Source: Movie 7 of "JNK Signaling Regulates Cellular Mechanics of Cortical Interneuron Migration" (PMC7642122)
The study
The authors grow explants of embryonic day 14.5 mouse medial ganglionic eminence (MGE) on a layer of dissociated cortical cells, film single interneurons migrating out, and test the role of c-Jun N-terminal kinase (JNK) signaling using an inhibitor or gene removal.

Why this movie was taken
It is the knockout half of a pair with a wild-type movie. The interneurons are conditional triple knockouts (cTKO): Jnk1 is removed by Dlx5/6-Cre in embryos already lacking Jnk2 and Jnk3. They express EGFP from the same transgene (green); the cortical cells beneath are wild type and carry no EGFP. Confocal z-series; branching was filmed with a 40x objective every 2 to 2.5 min. Two clips play in turn, each covering 1 h: clip 1, introduced by a title card, concerns growth cone splitting (bifurcation at the tip of the leading process); clip 2 concerns interstitial side branching (branches from the leading process not originating at the growth cone). Open arrowheads mark the features followed. Printed clock; scale bar 15 µm.

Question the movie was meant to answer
How do the leading processes of interneurons without JNK branch over time, at the tip and along the shaft?

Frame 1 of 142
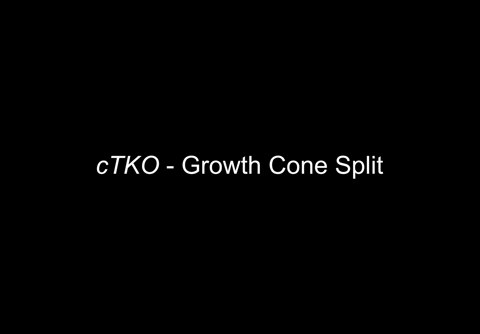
Medial ganglionic eminence interneurons are born in the ventral forebrain and migrate tangentially into the cortex, here modelled by cells leaving an explant across a bed of wild-type cortical cells. Each cell steers with a leading process tipped by a growth cone. In migrating interneurons generally, the process samples guidance cues by branching, either when the growth cone splits or when a side branch sprouts from the shaft; one branch is then kept, others retract, and the nucleus and soma follow in saltatory jumps. Branching depends on actin protrusion at the membrane and on microtubules that enter and stabilise the new branch. JNK phosphorylates microtubule regulators such as doublecortin, MAP1B and SCG10, so its loss could plausibly alter how often branches form or how long they last.

These interneurons lack all three JNKs while the cortical cells beneath keep theirs, so a defect would point to a need for JNK within the interneuron itself, although Jnk2 and Jnk3 were missing throughout the donor embryo. EGFP fills only the interneurons, outlining their processes against an unlabelled substrate.

No cell is visible yet: the card only announces a cTKO growth cone split, so the state of the leading process cannot be judged.

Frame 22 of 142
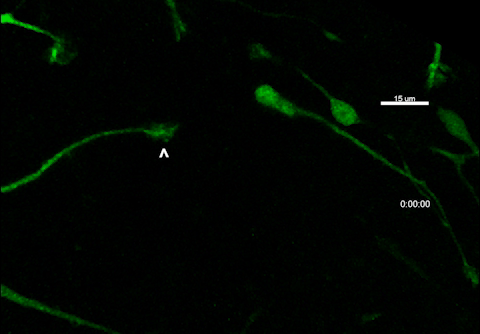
The followed interneuron starts the hour with a single, undivided growth cone. The growth cone spreads to roughly 10 µm, with a ragged front of short protrusions, at the end of a smooth leading process that runs at least 60 µm with no obvious side branch; its soma lies outside the field. This broad front is probably an actin-rich lamella with filopodia, while bundled microtubules support the narrower shaft. A split would probably require protrusion to persist at two sites while the membrane between them stalls or withdraws, with microtubules entering both arms.

Neighbouring cTKO cells show that losing JNK does not prevent polarisation or leading process extension. One soma has a lobe toward its long process, possibly the cytoplasmic swelling that precedes nuclear movement in migrating interneurons. Another cell's process forks, and thin offshoots near the long process could be branches or crossing neurites. With the clock at zero, branching rate and stability cannot yet be judged.

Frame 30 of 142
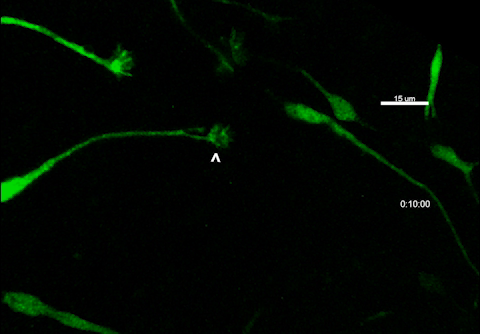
The followed interneuron's growth cone appears to be splitting unevenly while its tip keeps advancing. It has moved about 17 µm in 10 min. By 5:00 the cone had become a small spur and an oblique arm, with a separate EGFP-filled patch ahead that may have been linked to it by a thin or out-of-focus bridge. Two arms are now distinct: a thin one, roughly 7 µm long with no broad cone, and a neighbour carrying a compact, spiky cone. Probably protrusion persisted at two sites but favoured one, and microtubules may be entering that arm first. The thinner arm's fate is still open.

The rear is following: a broad, tapering swelling, probably the front of the soma or the swelling ahead of it, has entered the field. The neighbour whose soma had a lobe has moved its cell body roughly 10 µm along its process, supporting that lobe as a prelude to somal movement. Without JNK, tip splitting and somal advance can still occur; their frequency needs the wild-type comparison.

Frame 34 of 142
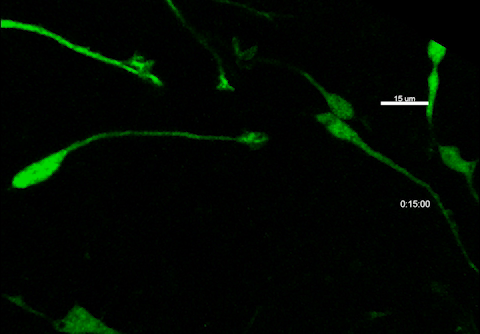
The followed interneuron resolves its split by keeping one arm. The thin arm shrinks to a short nub by 12:30 and is gone at 15:00, while the favoured cone advances about 11 µm on an undivided shaft. If the 5:00 spur was this arm, it lasted roughly 5 to 10 min. Probably its actin protrusion collapsed before enough microtubules could stabilise it.

The soma advances in step with this choice. By 12:30 the whole cell body has entered the field and filled the earlier taper, so that taper was its leading front. It then slows: its rear barely shifts while its front stretches into the process, a fast-then-slow pattern fitting saltatory movement.

A neighbour's fan-shaped cone now divides into a straight tip and a spiky lateral cluster, possibly another split. Another soma travels roughly 18 µm in 5 min, leaving a thin trailing process. Branch pruning and rapid somal movement can thus occur without JNK, though their normal timing remains untested here.

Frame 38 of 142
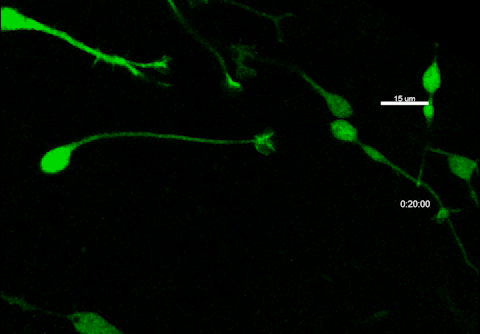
The followed interneuron now completes a step by pulling in its rear. Its soma's front barely moves while the back comes forward about 10 µm, turning the stretched cell body into a compact oval. This fits actomyosin contraction behind the nucleus, though neither myosin nor the nucleus is labelled. Its growth cone gains only about 2 µm but reopens into several spiky lobes on an undivided shaft, which may be renewed exploration or the start of another split.

The neighbour with the fan-shaped cone makes the clearer split: its lobes regather at 17:30, then separate by 20:00 into a cone-tipped arm roughly 13 µm long and a shorter, stout arm with a faint extension. Short filopodia-like spikes line its shaft as its soma enters the field. Another process, previously unbranched, now ends in a small Y. Two other cells carry a distinct swelling ahead of a rounded soma, the usual prelude to nuclear movement. Without JNK, cells can still form forks and contract their rear; how long these forks last remains open.

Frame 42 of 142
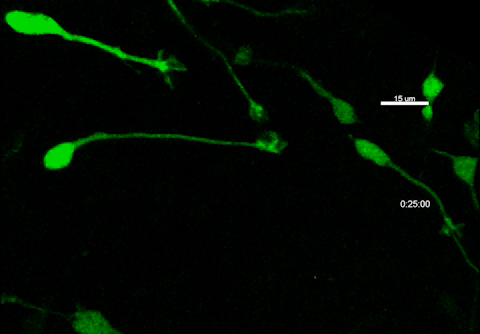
The knockout interneurons are pruning their forks. The followed cell shows this in its growth cone, which separates into two short prongs by 22:30 but reopens as one lobed cone by 25:00. This looks like a split begun and then abandoned, probably because membrane refilled the cleft before microtubules stabilised both arms. Its soma barely moves, so the tip explores while the cell body pauses.

The neighbour's stout lower arm shrinks to a thin spur and is only a faint stub by 25:00, while the surviving tip opens into several spikes and the soma follows. The small Y persists at 22:30, then loses one arm as the other extends about 5 µm.

One soma travels roughly 9 µm into the swelling ahead of it within 2.5 min, absorbing it, then slows to about 2 to 3 µm. This strengthens the reading of that swelling as a prelude to saltatory movement. Branch selection and translocation still work without JNK; any change in their rate needs the wild-type comparison.

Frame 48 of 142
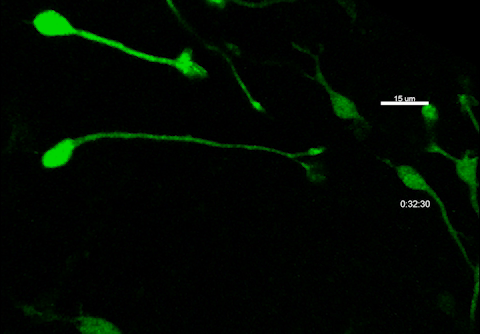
The followed interneuron now makes its clearest growth cone split. Its cone narrows at 27:30, opens at 30:00 into a fan about 8 µm wide, and by 32:30 has become two arms, each roughly 10 µm long. The fork lies near where the fan's rear had been, so the middle of the fan probably withdrew while its flanks kept protruding. One arm has a compact tip and the other a faint, spread cone; which will last is unclear. The soma barely moves, so exploration again accompanies a pause.

Two other cells show the rest of the cycle. One soma stalls until a swelling forms ahead of it at 30:00, then jumps about 13 µm in 2.5 min and absorbs it, drawing out a thin trailing process. Another forks close to its soma and extends a new arm that itself branches, while a faint protrusion spreads from the opposite pole, perhaps a trial of a new direction. cTKO cells can therefore split repeatedly.

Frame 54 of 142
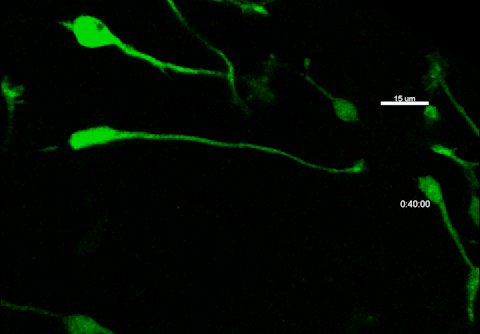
The followed interneuron resolves its second clear split by keeping the arm with the faint, spread cone. The compact-tipped arm is only a stub by 35:00 and gone at 37:30, so a fork of 10 µm arms lasted about 5 min or less. The survivor advances roughly 12 µm by 40:00, its cone reopening into short spikes. A compact tip therefore does not predict the winner; sustained actin protrusion and microtubule capture probably do. The soma advances by about 8 µm overall, in two small moves, and stretches into line with the process, leaving a thin trailing remnant.

The brighter neighbour shows a complete saltatory step: a swelling forms ahead of its soma at 35:00, stands apart by a narrow neck at 37:30, then is absorbed as the soma jumps about 12 µm in 2.5 min. A small EGFP-excluding spot, possibly a vacuole, travels with it. Short spikes now project from its shaft, perhaps an incipient side branch.

The cell testing its opposite pole has withdrawn that protrusion and trimmed its fork.

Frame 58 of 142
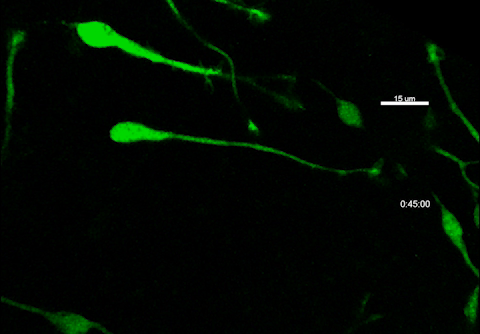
The followed interneuron's soma catches up with its tip, moving about 13 µm in 5 min in two similar steps, while the growth cone gains roughly 6 µm. The process therefore shortens as the cell body fills it; the trailing remnant is gone by 45:00, and the rear is rounded, which fits contraction behind the nucleus. The cone bends aside at 42:30, then shows a small spiky lobe with a separate EGFP patch about 6 µm ahead, possibly a thinly connected or out-of-focus front, so a new split is not yet established.

The brighter neighbour pauses at its rear while its proximal process thickens, probably as cytoplasm flows forward before the next step. Its faint distal end appears to fork into a thin arm and a broader-coned one. The earlier shaft spikes did not mature there; a spiky side protrusion about 5 µm long appears farther along the shaft. Tip and shaft protrusion can thus coincide in one cTKO cell, but this offshoot's persistence is untested.

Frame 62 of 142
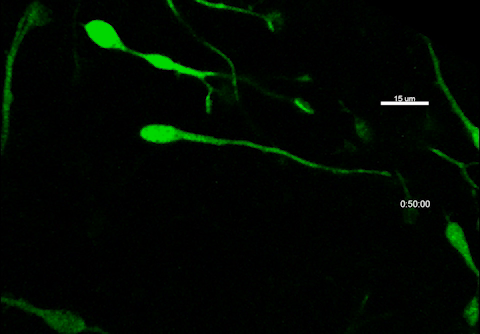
The brighter neighbour is turning its shaft protrusion into a true interstitial branch while also exploring at its tip. The 5 µm offshoot swells into a ruffled, lamella-like lobe at 47:30, then thins by 50:00 into a stalk with a small terminal enlargement, roughly 11 µm long. Probably actin spreads the membrane first and microtubules then enter a consolidated neck. The distal fork keeps both arms, one now with a compact cone. The thickened proximal process condenses into a swelling well separated from the soma, which has barely moved, so cytoplasm has gone ahead while the cell body waits.

The followed interneuron seems to split its tip again. The patch ahead of its shaft shows two short prongs at 47:30; by 50:00 only the sideways prong is distinct, now an arm roughly 16 µm long with a faint cone. A narrow gap separates it from the shaft, so a crossing process is not excluded. Its soma advances about 9 µm, more slowly in the second half. Whether this split steers the cell depends on which prong lasts.

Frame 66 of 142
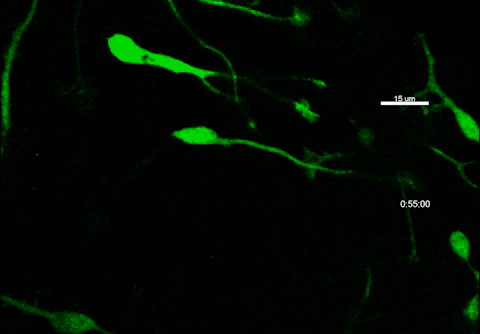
The followed interneuron now probably has a forked tip. The sideways arm lengthens about 13 µm in 5 min, to nearly 30 µm, while a spiky lobe opens at its origin and spreads forward, so protrusion continues in two directions. By 55:00 a faint thread bridges most of the gap from the shaft to this point, favouring a split of the cell's own growth cone over a crossing process, although overlap is not excluded. Its soma advances about 10 µm, slightly faster in the second half, and its rear tapers. The spiky cone on its shaft approached from outside, trailing a thin process, so it is probably another cell's.

The brighter neighbour redirects its interstitial branch. The downward end withdraws, and the branch now angles forward for roughly 12 µm; a faint tip beyond may belong to the crossing neurite. Both distal arms persist, so several branches coexist for at least 10 min. Its soma creeps, then moves about 6 µm as the neck widens, with EGFP-excluding spots, possibly vacuoles, entering it.

Another cell sprouts side branches along its shaft as its soma advances, so side branching without JNK is not unique to one cell.

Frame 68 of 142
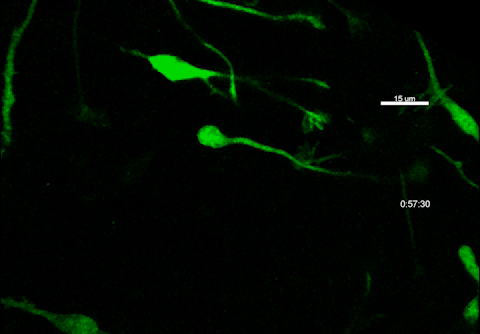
The brighter neighbour completes the saltatory step its forward swelling foreshadowed. Its soma jumps about 15 µm in 2.5 min, merges with the swelling and leaves a thin trailing process roughly 10 µm long, probably cytoplasm not yet pulled in. The base of its interstitial branch barely moves, so the cell body travels up to it, leaving the branch just ahead of the soma. The branch is now thinner, with a small spur, and may be weakening. Both distal arms persist, one opening into finger-like lobes, so the soma advances before the cell has chosen an arm.

The followed interneuron contracts its rear: its back comes forward about 7 µm, its front only 2 to 3 µm, rounding the tapered soma. Its sideways arm is not withdrawn; at least 24 µm of it remains traceable, though its tip is faint. The forward lobe has become a blurred patch just ahead, probably because it lies at another depth, and the link to the shaft shows a gap again, so the fork is likely but not proven.

Another process prunes its Y to a stub. Somal movement and branch selection thus proceed side by side without JNK.

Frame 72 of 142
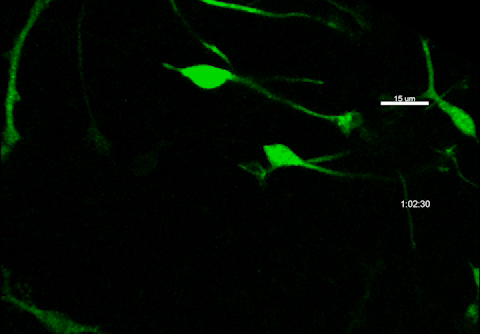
The followed interneuron makes its largest jump yet. By 1:00:00 its soma has barely moved (about 3 µm), while a spindle-shaped swelling forms ahead of it across a narrow neck. By 1:02:30 the soma has leapt roughly 20 µm, absorbing the swelling. Probably microtubule-based pulling and rear contraction combine. At 1:00:00, although the whole field is dimmer, its shaft runs to a fork from which a broad, faint arm continues forward and the sideways arm departs; the latter is still about 24 µm long at 1:02:30. This supports a further growth cone split whose arms have coexisted for about 10 min. The spiky cone on its shaft meanwhile moves rearward, opposite to the soma, with the thin offshoot ahead of the soma as its likely stalk. The lobed structure now behind the cell body is therefore probably another interneuron's growth cone that has passed it.

The brighter neighbour prunes its interstitial branch, which is a faint thread at 1:00:00 and then gone as the soma covers its base. Its soma advances about 8 µm, then only 2 to 3 µm. One distal arm gains about 11 µm and thickens while the other stalls, suggesting selection is under way. JNK loss therefore does not block side-branch removal or long somal jumps.

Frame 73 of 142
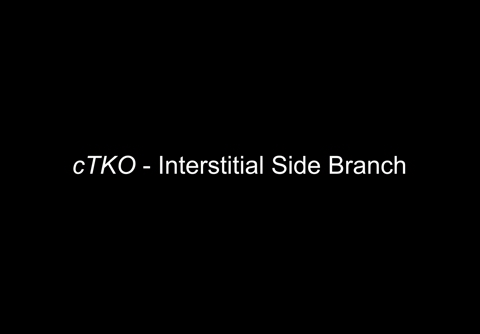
The movie leaves the first set of cells and turns to interstitial side branching, so no cell is visible and nothing further can be said about their unresolved forks.

A side branch poses a different problem from a split tip. A growth cone already has dynamic actin and exploring microtubules, whereas the shaft is held narrow by bundled microtubules. In other neurons, a local actin patch raises a filopodium from the shaft, and microtubules must loosen or be severed nearby before some can enter and stabilise it. JNK acts on several microtubule regulators, so its loss could affect this step, though that is a guess here. The first clip showed a cTKO shaft branch forming and being lost within roughly 15 to 20 min; the next can test whether such branches are typically so brief.

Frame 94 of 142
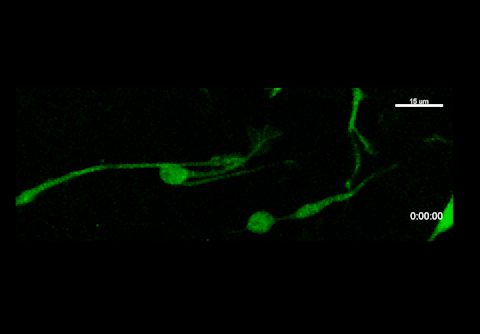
The second clip opens on knockout interneurons at different stages of migration, and no side branch can yet be assigned with confidence. One cell is poised to translocate: its round soma, about 8 µm across, sits behind a thin neck roughly 7 µm long, with a spindle-shaped swelling beyond and a faint trailing process behind. In the first clip, such swellings preceded somal jumps, so cytoplasm, probably with the centrosome and Golgi, may have moved ahead of the nucleus here too. Its leading process tapers to a slender tip without a broad cone.

A small knob near this shaft could be an early side branch, but it more likely ends the longer arm of a neighbour's fork, whose arms measure roughly 18 and 11 µm. Another soma lies against a long process and appears to send out two processes, one perhaps ending in a spread, fan-like cone, though overlapping cells blur their ownership. With the clock at zero, branch origin and lifetime remain open.

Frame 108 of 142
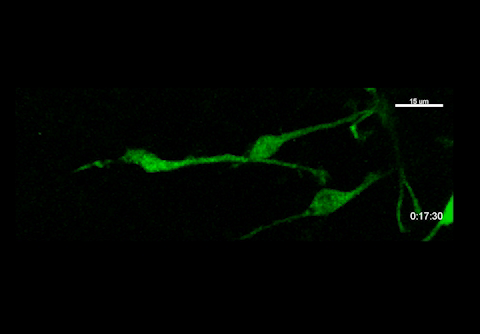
A knockout interneuron has raised and lost an interstitial side branch within minutes. As its soma enters the field at 2:30, short spikes stand on the shaft; by 5:00 one has become a stalk roughly 10 µm long with a spread tip, but only a thin nub remains at 7:30. By then the thickened proximal process has reached the branch base. Actin probably pushed the branch out before enough microtubules could stabilise it. The cell body then jumps about 16 µm by 10:00, arriving at the old branch site, so pruning precedes translocation here. Its leading tip advances past the neighbouring soma.

That neighbour owns the fan-shaped cone: its tip forks at 7:30 and 10:00 while the soma waits, then its soma travels about 17 µm by 15:00 on one main process.

The poised cell absorbs its swelling by 5:00, then slows and lengthens its trailing process to about 24 µm, perhaps testing the opposite direction. The forked process near its shaft drops its longer arm, the one ending in the knob, by about 5:00. Its other arm extends to meet the poised cell's tip, then shrinks to a hook by 17:30. A separate, deeper process descends beyond and forks by 15:00.

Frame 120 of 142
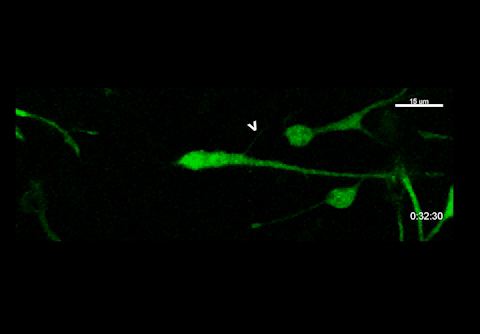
The marked knockout interneuron now builds a longer interstitial branch. At 22:30 the branch spans about 8 µm from the shaft, at the spot a neighbour's trailing process had touched, to that process's tip, with which it is still joined. At 25:00 to 27:30, free of the neighbour, it is roughly 17 µm long, then bends and shortens to about 12 µm by 32:30. It outlasts the contact, so it is probably the marked cell's own; the departing neighbour may have triggered it or pulled it out. Its thinness suggests few microtubules entered. Another offshoot near the soma, about 8 µm long at 20:00, disappears within 2.5 min, so side-branch lifetimes vary within one cell.

Meanwhile, the soma creeps as a swelling forms ahead at 25:00, then absorbs it by 32:30, its rear gaining about 5 µm in the last step. The branch base stays put as the cell body approaches, and the leading tip continues forward.

The neighbour's swelling stops at its fork while its soma waits, perhaps because neither arm has won. The lower cell's bulb-tipped rear process is now drawn forward, favouring a trailing process over a reversal.

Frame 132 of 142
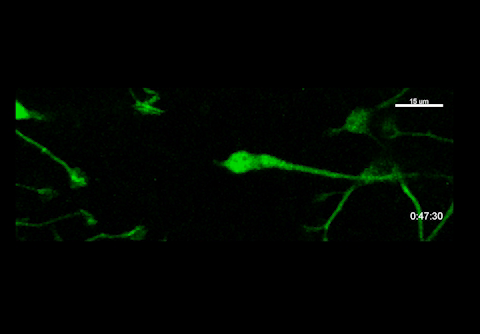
The marked knockout interneuron loses its longest interstitial branch after roughly 25 min. The branch briefly revives: its thin stalk broadens into a ruffled sheet by 35:00 to 37:30, probably renewed actin protrusion, then narrows to a thread at 42:30, is barely detectable at 45:00 and is gone by 47:30. Too few microtubules may have entered to hold it. The soma advances about 6 µm by 35:00, then holds for 10 min while a swelling forms ahead and passes the branch base. Only as the branch vanishes does the rear move another 7 µm, bringing the cell body to the old branch site.

The upper neighbour's soma jumps about 14 µm into its swelling by 35:00, then stalls at the fork with both arms apparently present.

The lower cell shortens its trailing process by 40:00, then puts out a spiky fan from the rear of its soma. The fan moves away from the cell body at 42:30 and 45:00 on an arm continuous with it, and by 47:30 the branched arm runs out of the field. This revives the possibility of reorientation, since interneurons elsewhere can turn a trailing process into a new leading one (PMC4396449), although its soma is now blurred beneath the marked cell's process.

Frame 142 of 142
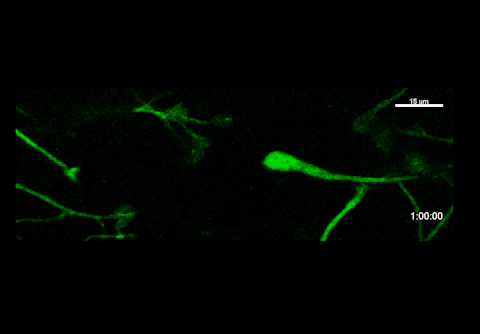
The marked knockout interneuron finishes the step its swelling began and prepares another. Its soma merges with the swelling by 50:00, and its rear then comes forward about 6 µm by 52:30, leaving a beaded trailing remnant. The cell rounds up and pauses while the remnant disappears, then its proximal process thickens from 57:30, probably as cytoplasm moves ahead again. No branch regrows at the lost interstitial site.

The branched arm beneath sheds both offshoots by 55:00 and thickens into one shaft, as a selected process would. Its upper end looks blunt and separate from the marked cell's process at 1:00:00. Because its cone had earlier moved away from the lower cell's soma, it is most simply that cell's rearward arm, but the soma is now too blurred to confirm the link or a completed reversal.

Another process prolongs its fork by roughly 6 µm per 2.5 min late on, its lower arm dividing into two, one with a fan-like cone. cTKO cells thus still branch at tip and shaft, prune and translocate; whether these are slower or shorter-lived requires quantified comparison with wild type.

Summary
MGE interneurons steer with a leading process whose tip and shaft send out trial branches, while the soma follows in jumps. EGFP outlines these knockout cells on unlabelled, JNK-competent cortical cells. In clip 1, the followed cell's single growth cone split by 10:00 and lost one arm by 15:00. It briefly formed two prongs at 22:30, split clearly at 32:30 and kept one arm by 37:30, then probably split again from 47:30 into a forward and a sideways arm that were still unresolved at 1:02:30. A brighter neighbour raised a side branch by 45:00, which reached about 11 µm at 50:00 and was gone by 1:02:30. Swellings repeatedly formed ahead of somata that then jumped into them, one leaping about 20 µm by 1:02:30. In clip 2, the marked cell's first side branch appeared at 5:00 and was a nub by 7:30. A second rose by 22:30, reached about 17 µm at 25:00 to 27:30 and was gone by 47:30. Probably actin drives these protrusions and microtubule entry decides which last, though neither was labelled.

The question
The movie answers partly. Interneurons without JNK still branch at the tip and along the shaft, and most branches followed to an outcome were pruned. The followed cell's resolved tip splits lasted about 5 to 10 min, one arm surviving (frames 30 to 34 and 48 to 54), but its last fork and the neighbour's distal fork lasted 10 to 20 min or more without a choice. Side branches lasted from under 5 to about 25 min (frames 58 to 72, 108 and 120 to 132). The companion wild-type movie shows the same repertoire: a tip split resolved within about 10 min, a longer-lived fork, and side branches lasting roughly 15 and 25 min. These few selected cells, sampled every 2 to 2.5 min, therefore reveal no obvious difference and cannot measure frequency; a review citing the authors' preprint reports that JNK inhibition or loss lowers the branching rate (PMC7466125). Nor can the movie separate interneuron JNK1 loss from donor-wide JNK2/3 loss.

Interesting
1. Three side branches disappeared as the thickened proximal process, swelling or soma reached their base (frames 68 to 72, 108 and 132), and two wild-type side branches did the same in the companion movie. Cytoplasmic advance might dismantle branches, or pruning might permit advance; either way this need not depend on JNK. Confidence is moderate for the association and low for cause. Test by aligning many branch losses to somal position, then blocking somal movement with blebbistatin.

2. In the followed cell's 32:30 split, the arm with the faint, spread cone survived and the compact-tipped arm was lost (frames 48 to 54). Sustained protrusion may matter more than a compact, bright tip. Confidence is low, from one clear case. Test by co-imaging actin and EB3 comets in both arms and asking which predicts survival.

3. The longest side branch arose where a neighbour's trailing process had touched the shaft, and was still joined to that process at 22:30 (frame 120). Contact might trigger branching, or the departing neighbour might pull a branch out, but coincidence or overlap is possible. Confidence is low. Test with two-colour mixed cultures, comparing branch initiation at contacted and uncontacted shaft sites.

